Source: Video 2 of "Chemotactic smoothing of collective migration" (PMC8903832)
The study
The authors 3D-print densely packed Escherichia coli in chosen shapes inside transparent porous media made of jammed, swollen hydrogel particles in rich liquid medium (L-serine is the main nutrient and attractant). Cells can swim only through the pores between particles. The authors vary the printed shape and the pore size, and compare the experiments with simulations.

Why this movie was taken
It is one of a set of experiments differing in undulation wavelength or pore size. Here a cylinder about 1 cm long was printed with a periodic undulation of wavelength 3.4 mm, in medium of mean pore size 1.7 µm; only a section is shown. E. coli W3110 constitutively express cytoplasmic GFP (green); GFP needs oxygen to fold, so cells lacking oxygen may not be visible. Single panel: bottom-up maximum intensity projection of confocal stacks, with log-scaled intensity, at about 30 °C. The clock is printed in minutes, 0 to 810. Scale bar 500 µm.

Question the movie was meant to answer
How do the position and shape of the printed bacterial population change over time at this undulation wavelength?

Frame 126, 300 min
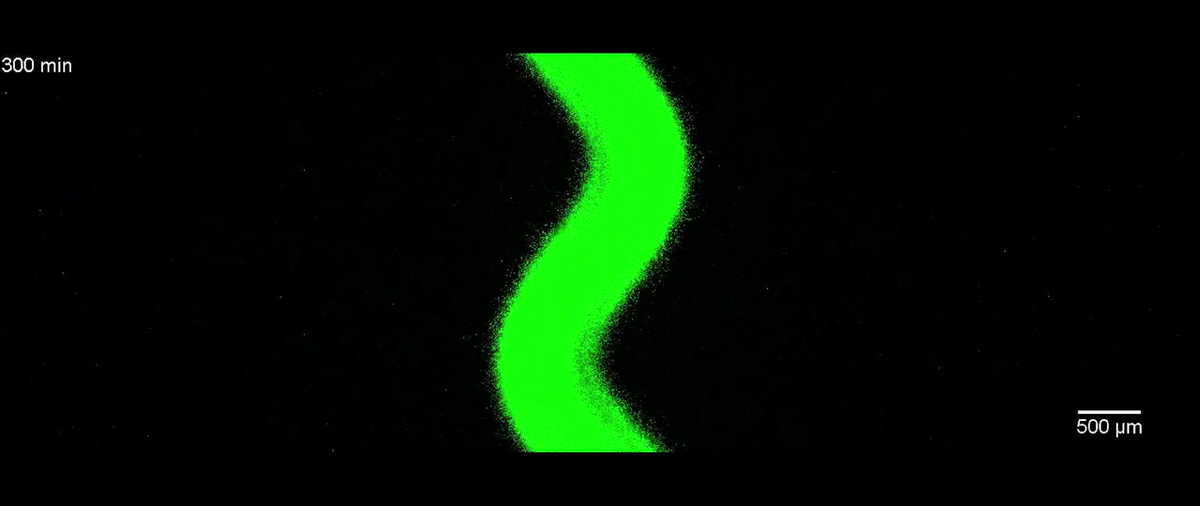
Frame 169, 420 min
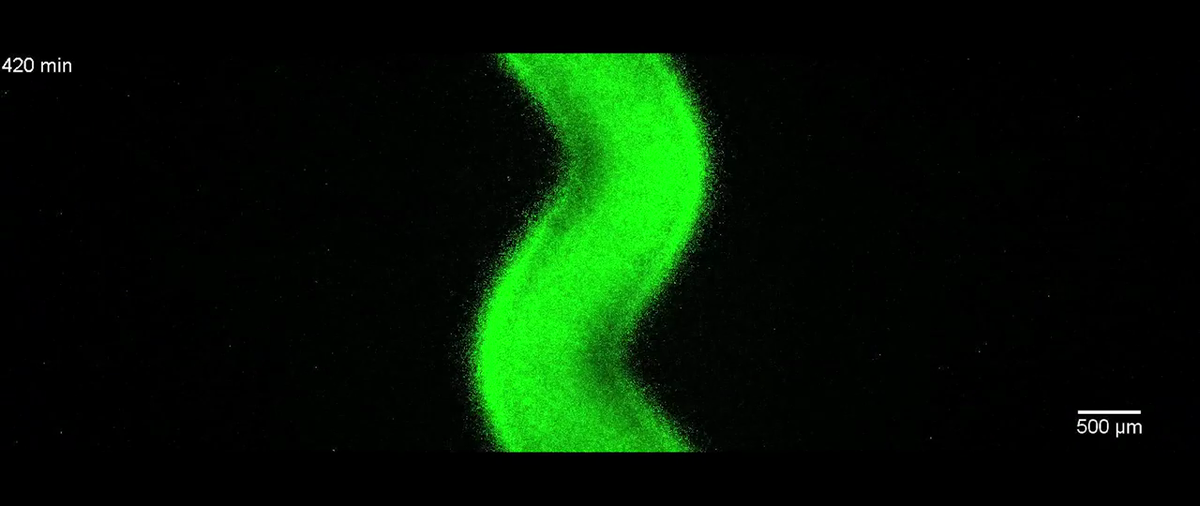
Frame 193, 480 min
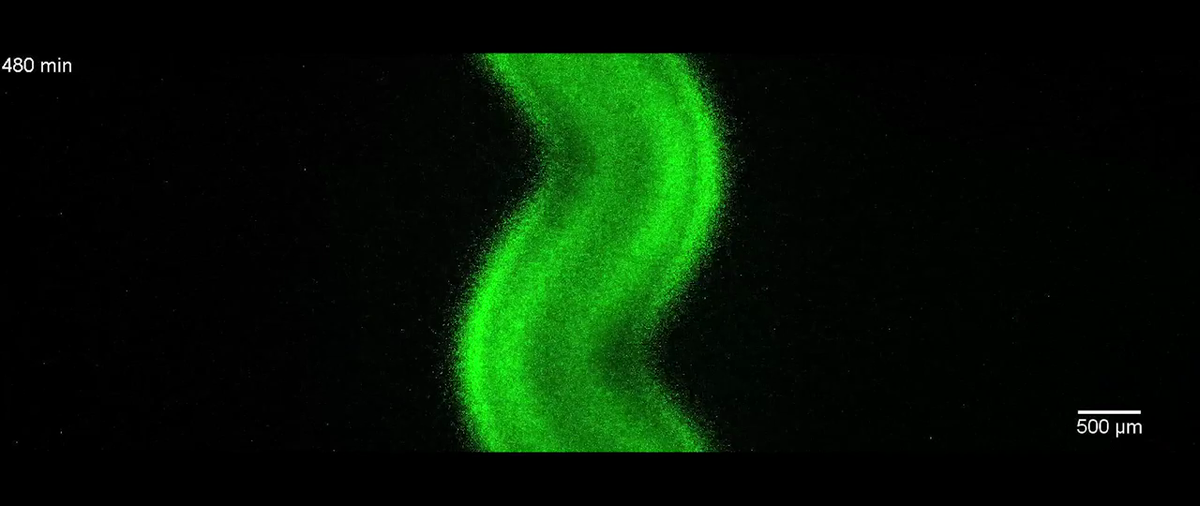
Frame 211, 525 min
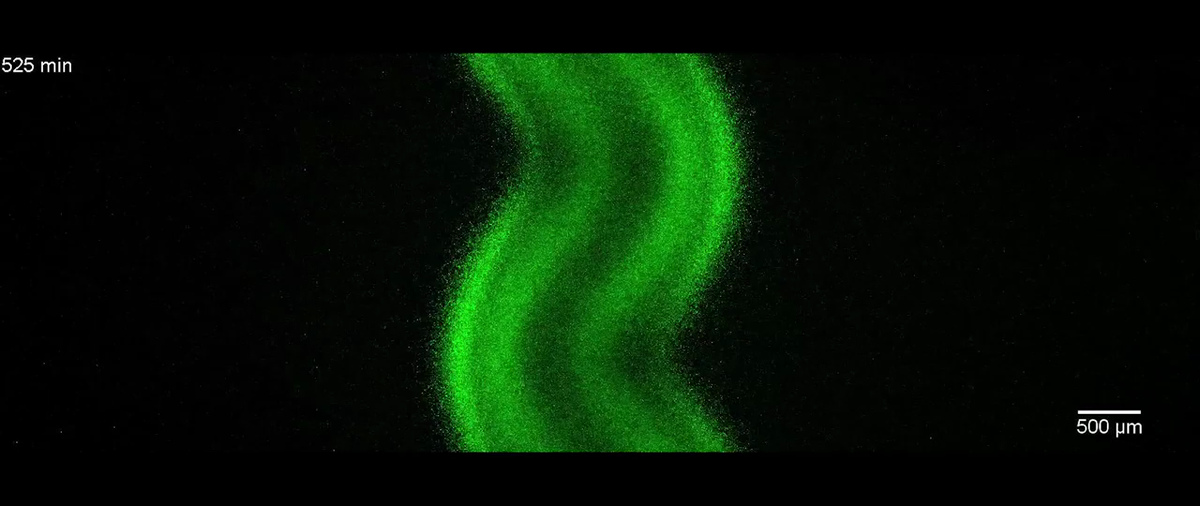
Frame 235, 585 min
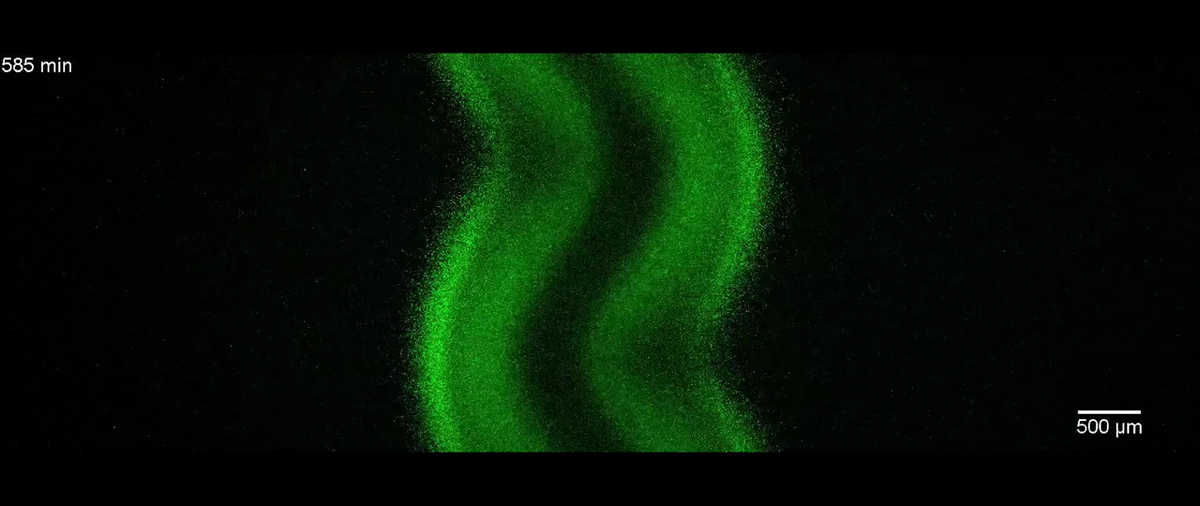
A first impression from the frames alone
Fronts flatten faster than constant-speed geometry allows, so trough cells really are faster. The reading notes missed a simple null. A sinusoidal front moving along its normal at one uniform speed keeps its crest-to-trough offset until the trough focuses, then flattens with no difference in cell response. With an amplitude near 0.35 mm and a wavelength of 3.4 mm, the trough radius of curvature is about 0.83 mm. This null could therefore produce a delay followed by smoothing without chemotactic saturation. Using my rough crest positions, it predicts an offset still near 0.7 mm at 585 min and about 0.5-0.55 mm at 810 min. The notes measured about 0.45 mm and 0.25-0.3 mm. Smoothing also starts around 420-480 min, when the front is only about 0.6-0.7 mm from the printed centreline, before focusing is complete. Trough cells therefore seem to have excess normal speed, though part of the delay and of the late flattening is plain geometry. Edge diffuseness and the 3D shape limit certainty.

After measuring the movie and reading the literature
Wavy bacterial front flattens faster than geometry predicts
In one experiment, the hollows of a wavy front of swimming bacteria kept pace with the bumps for about five hours, then advanced 1.2 to 1.6 times as far per hour, flattening the wave by some 170-300 µm more than a front moving at one uniform speed would.

What could not be tested comes first: nutrient, receptor response and raw 3D stacks are not in these movies, so the cause of the speed difference is inferred, from one unreplicated sample.

A wavy line of bacteria printed in a gel swims outward and the wave flattens. The authors say that cells in the hollows move faster than cells on the bumps. The first reader raised a fair doubt: a front moving everywhere at one speed, perpendicular to itself, also keeps its shape and then flattens, because hollows close up. Is that enough?

I traced both outer edges at 55 distinct time points. Crest and trough advance equally for about five hours: 380 and 362 µm on the left, 369 and 376 on the right, at 300 min. From about 400-450 min the crest-to-trough offset falls from about 700 µm to 461 and 386 µm at 585 min, and 248 and 195 µm at 810 min. The measured outline moved at uniform normal speed, matched to the crest, predicts 586-672 µm and 434-508 µm at those times. The shortfall, 138-301 µm, appears in 2 of 2 flanks and at every edge definition. Blurring the predicted front shrinks the gap, to about 60-90 µm on the left at 585 min, but does not close it. Normal speed after 390 min is higher at the trough than the crest in 9 of 10 flank-windows; by the last right-flank window they are equal.

So geometry is not enough, although it supplies about half of the flattening. The claim that smoothing precedes focusing holds only weakly, on the right flank.

The other experiments are less uniform. Video 3 beats the null in 2 of 2 flanks. Video 1 does so in 1 of 2; its left flank stays close to geometry (129 v 147 µm at 170 min, 79 v 77 at 270 min), and its right flank has print defects. Altogether 5 of 6 experimental flanks exceed the null. All 3 usable simulated flanks do.

The best explanation is the paper's own: trough cells see less nutrient and respond more strongly. Merging of the two sides of the hollow is not excluded, though the trough is dimmer, not brighter. Two things fit the model poorly: the simulated excess begins within 10-20 min while this experiment waits hours, and crest and flank differ less than in the simulation. The paper sets the early transient aside, and Video 1 right flank shows no such wait, so I give the delay little weight.

The paper already plots this amplitude decay (Fig 1F) and claims faster valleys from simulations (Fig 4). What is added is a stricter test of that claim, not a new phenomenon.

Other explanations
1. Constant-speed geometry only. For: preserves the offset to about 400 min, then gives about 45-55% of the final loss; nearly suffices on Video 1 left. Against: 138-301 µm unexplained here, 2 of 2 flanks. As sole cause here: 0.04; as contributor: near certain.

2. Blurred or overlapping edge tails. For: edges are 110-180 µm wide, and blur removes up to about 80 µm of the excess. Against: a null front blurred by 111 µm still gives 523-579 µm at 585 min (observed 328-461) and 388-436 at 810 min (observed 193-248). As sole cause: 0.04.

3. Converging sides after focusing with faster local spread at the kink. For: left onset at focusing; excess largest at the trough. Against: trough dimmer; right onset slightly early. Not excluded: 0.22.

4. One fixed curvature-speed law. For: right sign after 450 min. Against: trough curvature already about 1.8-2.1 per mm before 300 min with no speed difference. 0.1.

5. Display scaling, drift, repeated frames. Background rises from 0 to 5-11 grey levels and was subtracted; both flanks agree in sign. 0.02.

6. 3D projection. The printed path is planar, so a uniform-speed 3D front projects to the same 2D curve (inference); out-of-plane print error untested.

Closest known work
PMC8903832 (source, opened): the nearest. Same experiment; claims faster valleys from simulation and plots amplitude decay. Left as new: only the geometric null test and local normal speeds from the movie.
PMC9119553 (opened by keyword only): confined bacterial spreading; smooth/undulat/curvature hit only the reference list.
PMC4690605 (not opened): phage fronts distorted by obstacles; abstract only.
PMC8526172 (not opened): abstract uses a least-time principle for fronts with only a local speed, the same null idea in another system.
The cited theory companion (Alert and Datta 2021) was not found, so its content is unchecked.

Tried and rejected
First contour pass was corrupted by the scale bar and by thresholds above the late signal; masked and repeated. 'Excess confined to the trough, crest equal to flank' was dropped: flank exceeds crest in 8 of 10 windows, slightly, and by 25% in one (155 v 193, left, 450-525 min). Video 4 right-flank null gave impossible negative values and was discarded. Right-flank null restarted at 585 min is poorly defined because the front is already flat. Local curvatures are noisy, so no curvature coefficient is claimed. Simulation scale bars give wavelengths about half to two-thirds of those stated, so only ratios were used.

